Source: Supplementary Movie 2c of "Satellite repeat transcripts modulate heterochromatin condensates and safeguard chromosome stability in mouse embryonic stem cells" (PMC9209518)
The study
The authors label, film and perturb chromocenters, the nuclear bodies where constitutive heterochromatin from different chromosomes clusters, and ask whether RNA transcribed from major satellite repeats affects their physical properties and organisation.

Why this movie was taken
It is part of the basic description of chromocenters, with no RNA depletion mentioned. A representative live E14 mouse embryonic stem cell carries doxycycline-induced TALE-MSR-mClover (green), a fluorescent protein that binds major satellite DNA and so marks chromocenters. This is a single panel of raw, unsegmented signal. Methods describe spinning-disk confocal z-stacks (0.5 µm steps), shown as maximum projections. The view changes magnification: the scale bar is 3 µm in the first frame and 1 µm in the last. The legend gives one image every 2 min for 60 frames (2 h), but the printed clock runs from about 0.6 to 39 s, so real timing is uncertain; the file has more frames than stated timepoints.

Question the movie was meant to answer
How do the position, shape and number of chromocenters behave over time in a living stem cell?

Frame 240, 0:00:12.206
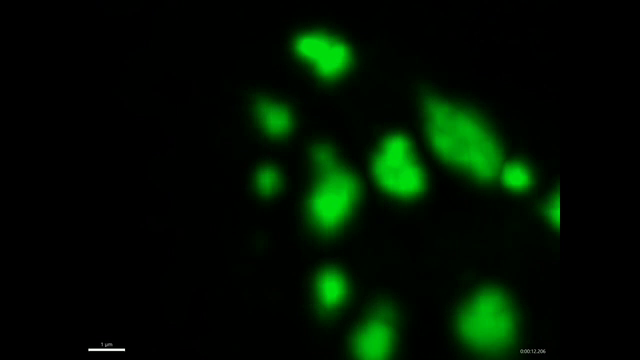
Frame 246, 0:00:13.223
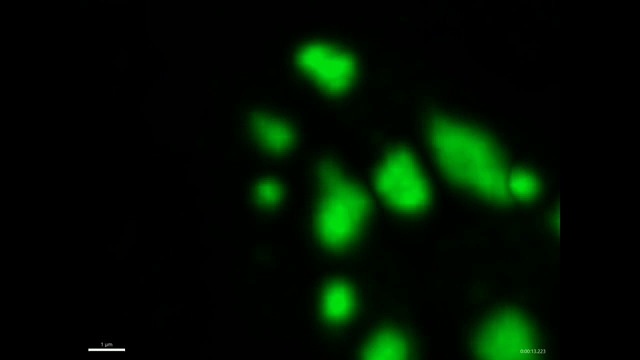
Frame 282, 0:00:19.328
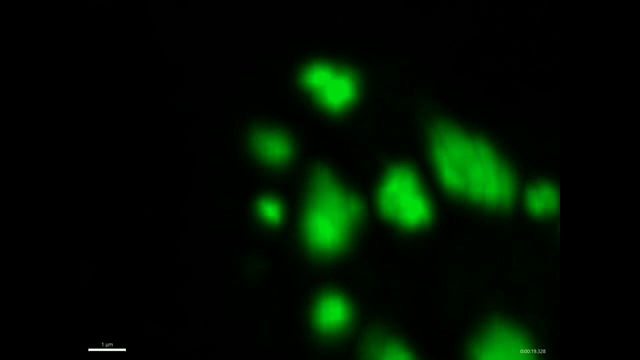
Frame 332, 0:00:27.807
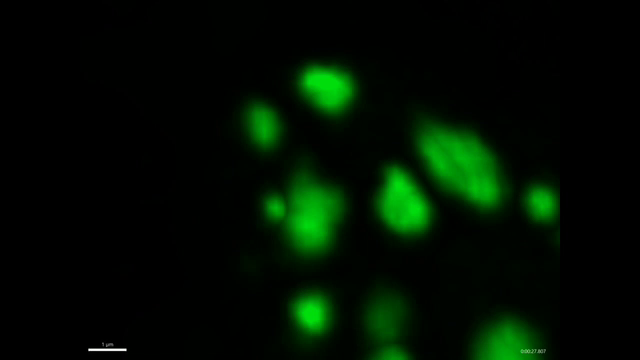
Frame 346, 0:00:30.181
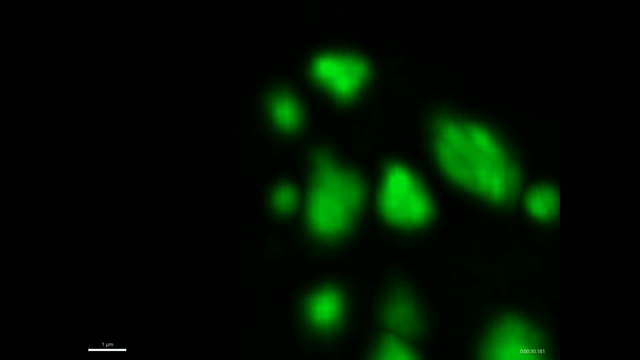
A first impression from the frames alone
The neck scar never retracts: a taper stays for the rest of the movie and sharpens again late. Seen: after the split the lower lobe keeps a dim tapered point on its old neck side. It broadens to a cone, then is again distinct and thin at about clock 30-35 s, and is still there at 39 s. Known: surface tension should remove such a point from a fluid droplet. Inference: the point is still under load, either from a satellite or flanking-chromatin thread too thin to see or from its own chromosome arm. The re-sharpening is the informative part, because passive relaxation alone should not reverse.

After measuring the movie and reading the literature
Pointed stump persists after a chromocenter splits
In one living mouse stem cell, the larger piece of a split heterochromatin body kept a faint point at the broken neck that shortened and then reached outward again instead of rounding off, but nothing in the movie shows that it is being pulled.

The test that the load claim needs, 3D stacks with a label on the DNA beside the satellites, cannot be run on this movie. What follows is therefore a shape change seen in 1 split in 1 cell, with its cause untested.

Chromocenters are clusters of satellite DNA, and whether they behave as liquid drops is disputed. Here a dumbbell-shaped chromocenter stretches its neck, which breaks near frame 234. The larger piece keeps a faint point where the neck was, to the end of the movie. It measures about 30 px after the break, 20 px through frames 252-340, then 31 and 27 px. So it shortens by a third before recovering; it does not simply persist unchanged.

Checking the recovery contour by contour weakens it. The faintest edges move outward by 6-7 px, but a middle contour does not, and the bright core recedes by 3 px as the lobe dims. The width does not change, so the raw signal gives no thinning; the narrower tip is seen only in the segmented rendering. The faint-edge shift ranks first of 27 circular shifts, but the late window was picked after viewing. Four of four other bodies show no lengthening.

A continuing load is not shown. The point stays near 100 degrees while the bearing to the detached piece is 115-131; slow trends are shared, but step-to-step changes are not, and no linking ridge was found. The lobe also broadens and moves toward its right neighbour and back. Turning or flattening of an irregular lobe could thus give the same picture. Small spots look stretched near the vertical from many viewing angles, so blur may lengthen the point, though it does not explain why only one side has it.

Failure to round off argues against a simple low-viscosity drop. That is unsurprising: mouse heterochromatin foci have been likened to collapsed polymer globules, and HP1alpha-DNA condensates take minutes to coalesce when the DNA is longer.

Lasting tails are not unique to this cell. In the one other independent cell, a round body joined by a small spot carries a tail of 39-70 px against a 9-11 px control edge in 10 of 10 sampled frames. It did not follow a split, so it supports lasting points only, not re-extension.

The source paper describes extrusions and marks protrusions in Figure 1c. I found no stump followed after cleavage there, in Supplementary Figure 1 or in the review passages, where the authors said they could not do rounding and neck analysis.

Verdict: a partly confirmed, modest shape change, most likely ordinary polymer-like chromatin moved by its surroundings.

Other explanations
(1) Turning or flattening of a fixed irregular lobe, about 27%. FOR: taper length tracks lobe brightness (rho -0.73), radius (+0.57) and spindle orientation (-0.66); step-to-step it tracks the lobe's own orientation (-0.43, p=0.03, uncorrected, one of ten tested); width unchanged. AGAINST: step-to-step changes do not track brightness (-0.05) or spindle orientation (0.05), and other bodies do not lengthen. Rotation of this lobe alone cannot be excluded.

(2) Axial blur as whole cause, about 5%. FOR: small spots are typically about 1.25 times taller than wide through much of the 360 deg turn (range about 0.8-1.4), so some stretch lies near the taper direction. AGAINST: no matching skirt opposite the point or on the top body. Blur may still lengthen it.

(3) Pull from the detached lobe, about 4%. AGAINST: taper direction (95-110 deg) differs from the bearing (115-131 deg); taper length and bearing are uncorrelated step to step (0.06), likewise distance (0.20, n.s.). FOR: slow trends with distance (rho 0.47) and bearing (-0.51). No separate ridge found, but off-axis signal is contaminated by the taper and an unlabelled thread would be dark.

(4) Pull by its own chromosome arm, about 4%: compatible, untestable in one colour.

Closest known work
Nearest: PMC9209518 (source, opened): same cells, reporter and protrusions; differs in not following a stump after cleavage. PMC7932698 (passages opened): HP1alpha-DNA condensates in vitro take minutes to coalesce with longer DNA and DNA stays in separate territories; in vitro and fusion, not a split in cells. PMC7163299 (passages opened): mouse fibroblast foci resemble collapsed polymer globules; no split followed in what I read. PMC8514506, PMC10191439 (abstracts only): viscoelastic relaxation and irregular base shape in other condensates. Left as new: only the time course of one stump after one split.

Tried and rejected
Display clip at 221: relative thresholds replaced by fixed contours, then both compared. Fixed contours turned out to be affected by lobe dimming, so each contour was reported separately. Intact-neck length withdrawn (ray cap). Zoom corrected only coarsely, between bar readings. Repeated frames collapsed. A uniform one-sided optical tail rejected because the top body lacks one. First tracker failed on the small left spot and was redone. First 2a tail measurement failed; redone with hand seeds. Rank-sum p values set aside for autocorrelation. 3D rotation cannot be fitted from one projection.

